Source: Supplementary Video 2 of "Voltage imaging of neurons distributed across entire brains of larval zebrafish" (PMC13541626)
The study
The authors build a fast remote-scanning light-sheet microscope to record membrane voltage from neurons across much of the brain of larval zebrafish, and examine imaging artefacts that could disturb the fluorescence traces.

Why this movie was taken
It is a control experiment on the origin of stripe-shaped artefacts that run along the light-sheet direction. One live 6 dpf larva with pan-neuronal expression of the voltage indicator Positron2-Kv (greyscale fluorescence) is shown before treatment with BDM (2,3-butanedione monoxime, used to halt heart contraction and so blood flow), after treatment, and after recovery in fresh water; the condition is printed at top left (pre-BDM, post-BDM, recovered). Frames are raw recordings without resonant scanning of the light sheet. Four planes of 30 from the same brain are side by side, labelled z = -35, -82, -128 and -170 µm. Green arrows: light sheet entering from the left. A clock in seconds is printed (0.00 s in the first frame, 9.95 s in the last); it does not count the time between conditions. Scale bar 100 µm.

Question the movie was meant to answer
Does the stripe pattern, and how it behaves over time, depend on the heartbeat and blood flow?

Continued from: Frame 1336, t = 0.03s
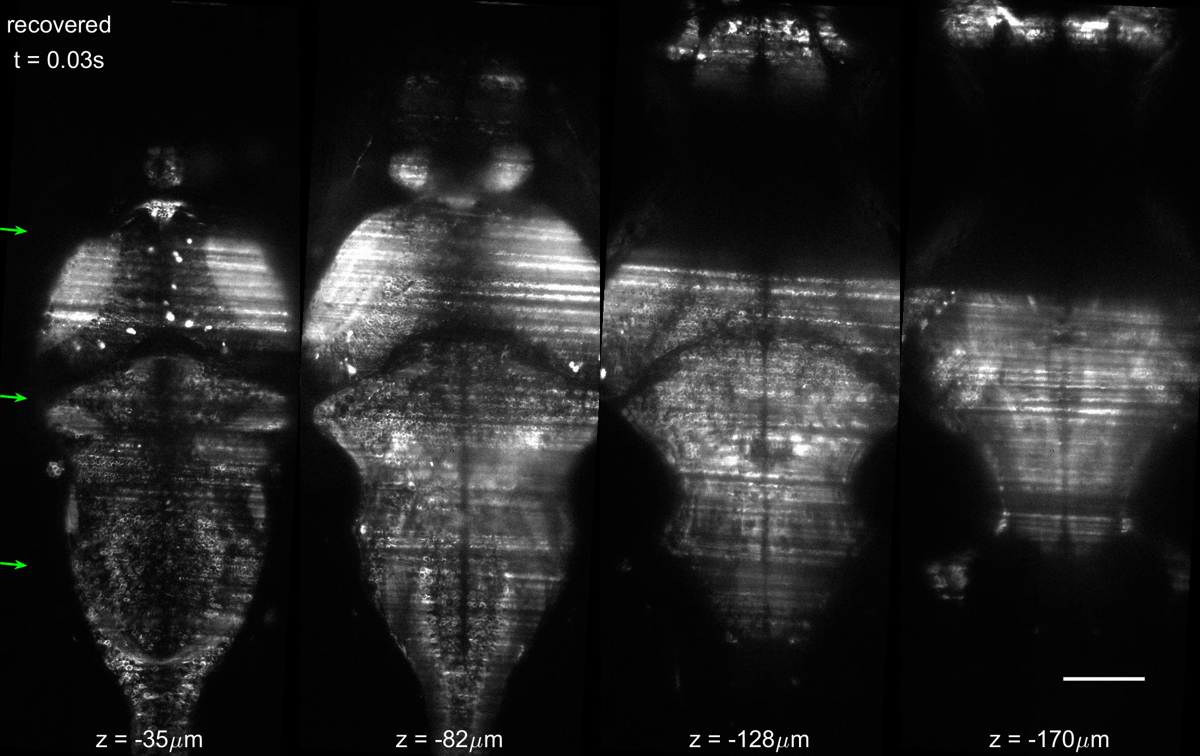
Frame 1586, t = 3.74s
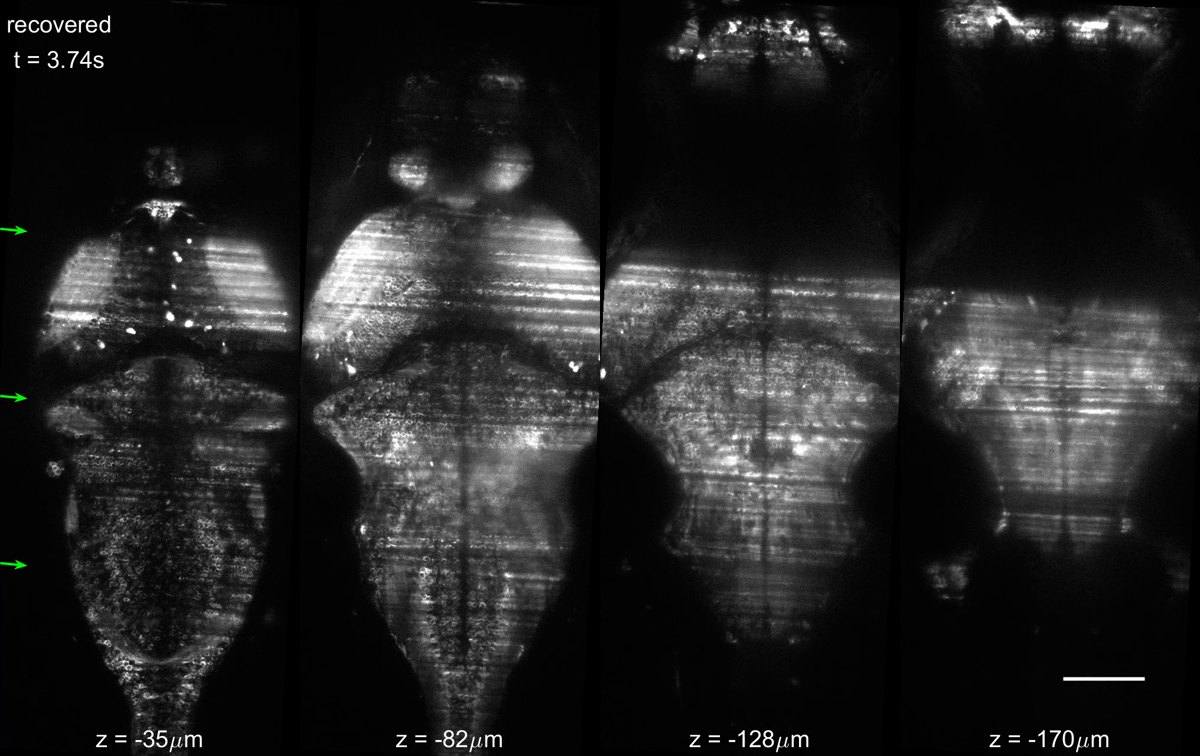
The recovered larva again lets light reach its neurons unsteadily, so the disturbance that BDM silenced has come back. Over 3.7 s, several bands in the tectum soften, sharpen and change brightness, some by tens of percent, most widely in the half farther from the light source; bands in the hindbrain behind the cerebellum and at its tail end also vary. Somata, the midline and the bright cells at the rear tectal border stay put, so the brain is not detectably twitching.

Because the brain lies close to its BDM position, the returning flicker weakens the idea that the treated beam had simply missed a vessel. Two strong tectal bands start again at the same places on the lit side as before treatment. Just before the dark gap, light varies by about 2%, hardly more than under BDM; just beyond it, by about 11%. The disturbance is thus added inside the brain, most simply by red cells moving through a capillary there, though none is resolved and other myosin-driven motion would recover too.

The return is not complete. Cerebellar bands that flickered before treatment at 82 µm stay as quiet as under BDM. Perhaps the vessel responsible now lies out of the beam or has not regained its flow. Many bands persist throughout, consistent with fixed tissue sources.

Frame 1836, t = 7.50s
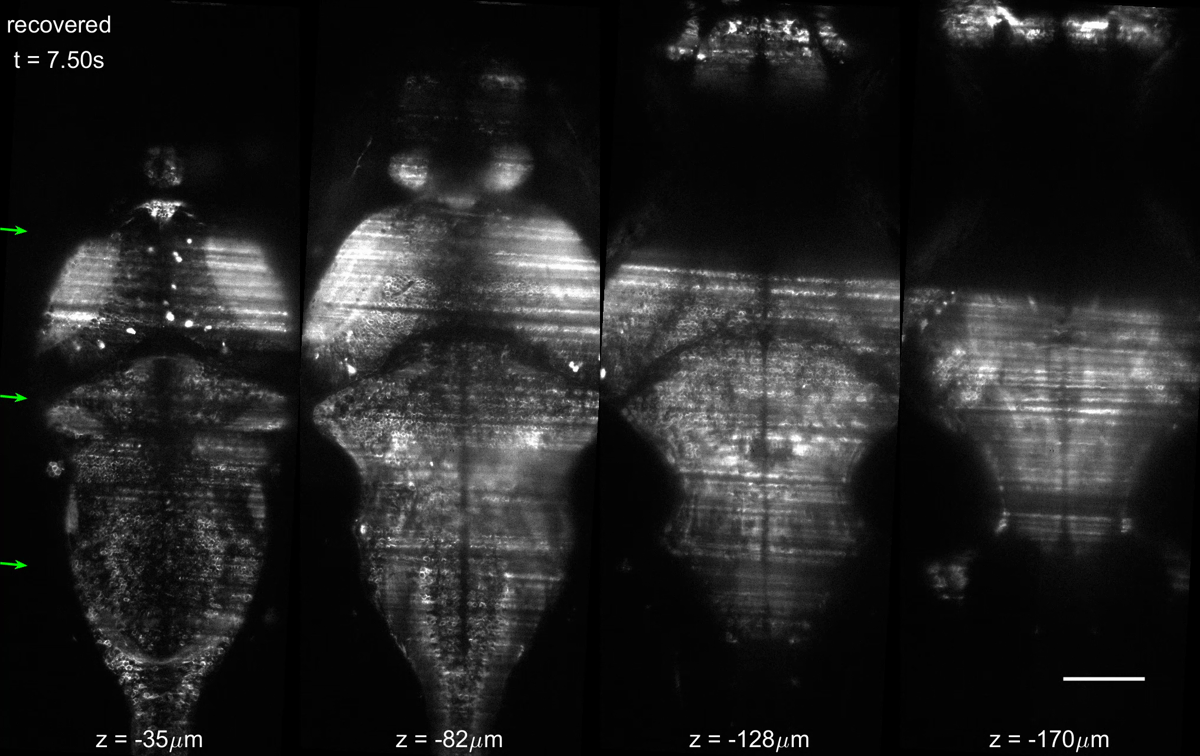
The recovered larva keeps disturbing the light that reaches its neurons, with no sign of settling back into the stillness seen under BDM. Over these 3.8 s, bands in the tectum farther from the light source, clearest at 82 µm depth, lose and regain contrast, and by the end some are softer while a neighbouring stretch is brighter. The near tectum changes over a smaller area, chiefly along the bands that begin there, and the forward nuclei hardly change. The cerebellar bands at 82 µm stay quiet, and somata and the bright cells at the rear tectal border stay put.

Brightening beside dimming shows that light is mostly being redirected. Across the far tectum at this depth, single bands vary by about 6% over the recovered recording while their sum varies by about 1%, hardly more than under BDM. Pure absorption would cast shadows without matching bright bands, whereas red cells, which differ from plasma in refractive index, could act as passing lenses. This is inferred, since no red cell is resolved.

The flicker has now lasted about 7.5 s, matching the quiet stretch under BDM, which strengthens the case for a reversible, probably blood-driven cause. The bands still share no rhythm that can be assigned to the heart.

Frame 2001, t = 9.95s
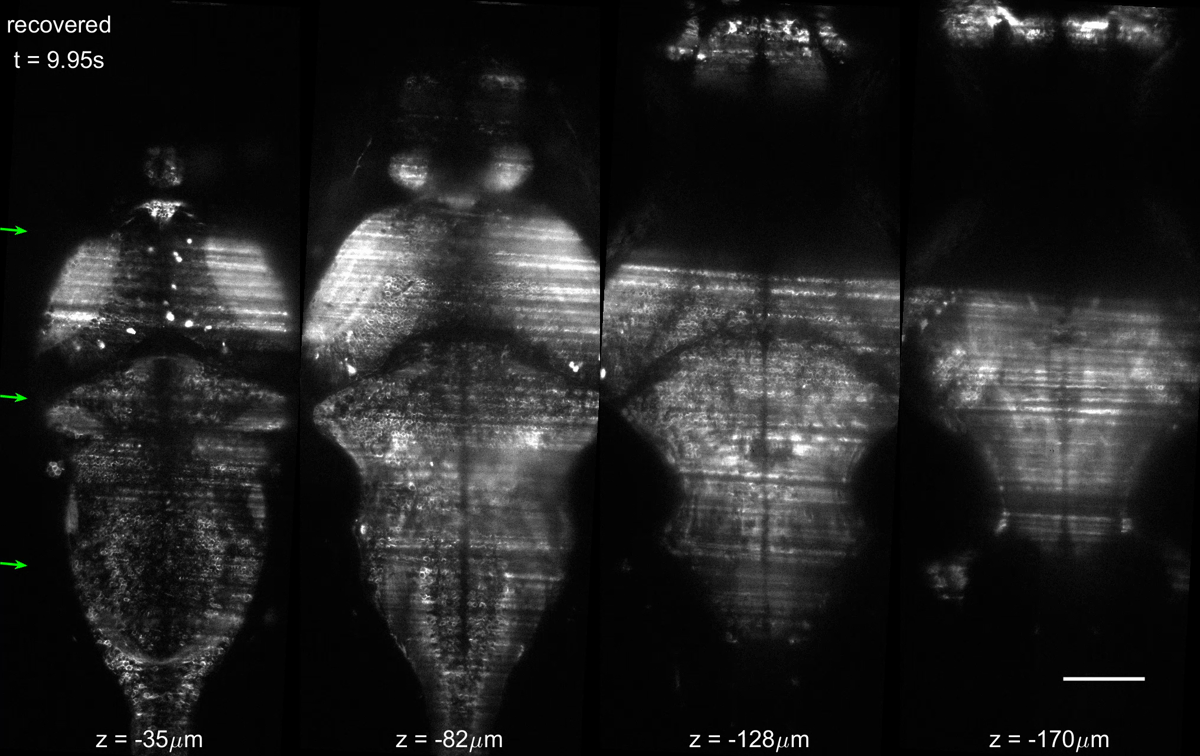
The recovered larva ends its recording with the light reaching its neurons still unsteady: over the last 2.4 s, bands in the tectum farther from the light source, and others in the hindbrain between the ears and toward its tail end, change contrast without a lasting trend. Cerebellar bands at 82 µm remain quiet. Somata, the midline and the bright cells at the rear tectal border stay put. The flickering places vary by about 5%, as they did before treatment and about eight times more than the untreated flicker sites did under BDM.

Across the three conditions, stripes persist throughout, but their flicker quiets under BDM and largely returns after washout. The fixed bands therefore do not need a beating heart and probably arise from stationary tissue, while the flicker needs something BDM reversibly stops, most simply blood flow. Flicker that starts at a capillary-sized gap inside the tectum, both before treatment and after recovery, points the same way. This is one fish without resolved red cells or a demonstrated heartbeat rhythm, so vessel pulsation or other myosin-driven motion could still contribute.

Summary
In this living larva, light reaches the Positron2-Kv-labelled neurons through skin, brain and vessels, so the tissue shapes the voltage signal before any neuron changes it. In the untreated fish (0.00–9.92 s), strong stripes across the tectum and hindbrain stay fixed while other bands flicker within 0.06 s, some by 25% or more. The brain itself holds still. Neighbouring bands often change in opposite directions, so light is mainly redirected. Red cells driven by the heart probably act as passing lenses, though none is resolved.

After BDM, which blocks myosin and should halt the heart, stripes remain in a different arrangement but become almost frozen (0.07–9.88 s on that recording's clock): places that varied by about 5% now vary by about 0.6%. The brain sits slightly differently, which could explain the rearrangement.

After washout in fresh water (0.03–9.95 s), the brain lies close to its BDM position and flicker returns in the tectum and hindbrain, but not in the cerebellum at 82 µm. Fixed bands therefore probably come from stationary tissue, while the flicker needs a motion that BDM reversibly stops.

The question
Partly. The movie separates two components. Stripes exist without a beating heart, as the BDM frame at 7.49 s shows, so the pattern itself does not depend on flow. Its change over time appears to: bands vary from 0.00 to 9.92 s before BDM, barely change from 0.07 to 9.88 s under BDM, and vary again from 0.03 to 9.95 s after recovery. Single frames show the stripes; only comparison within each condition shows the flicker. Reversal in one fish supports blood flow, as does flicker that starts at a capillary-sized gap, and moving red cells cause such flicker in other larvae (PMC6158350). But neither the heart nor red cells were seen, and the bands share no rhythm that can be assigned to a heartbeat. Vessel pulsation or other myosin-driven motion therefore remains possible.

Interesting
Some flicker is born inside the brain. On the lit side of the tectum at 82 µm, a dark gap about 5 µm wide marks where one flickering band begins, before BDM and after recovery; under BDM the gap is indistinct. It could be a capillary that narrows without flow, or a vessel that left the plane through a small depth shift. Confidence that it is a vessel is moderate; that it narrows, low. Labelled endothelium and red cells would decide. Such internal sources also help explain why the far tectum flickers more than the near one, clearest at 82 and 128 µm; illuminating from the opposite side should reverse this.

Flicker does not return everywhere: cerebellar bands at 82 µm stay quiet after recovery. A vessel may have shifted out of the beam or failed to regain flow. Confidence is low; imaging flow in the same vessels before and after washout would test it.

Most bright cells over the tectum keep their places to within a few micrometres through all three conditions, changing mainly in brightness. They fit stationary meningeal cells, such as brain lymphatic endothelium (PMC8067019), better than roaming microglia. Confidence is moderate. Reporters for both, with the time between conditions recorded, would decide.

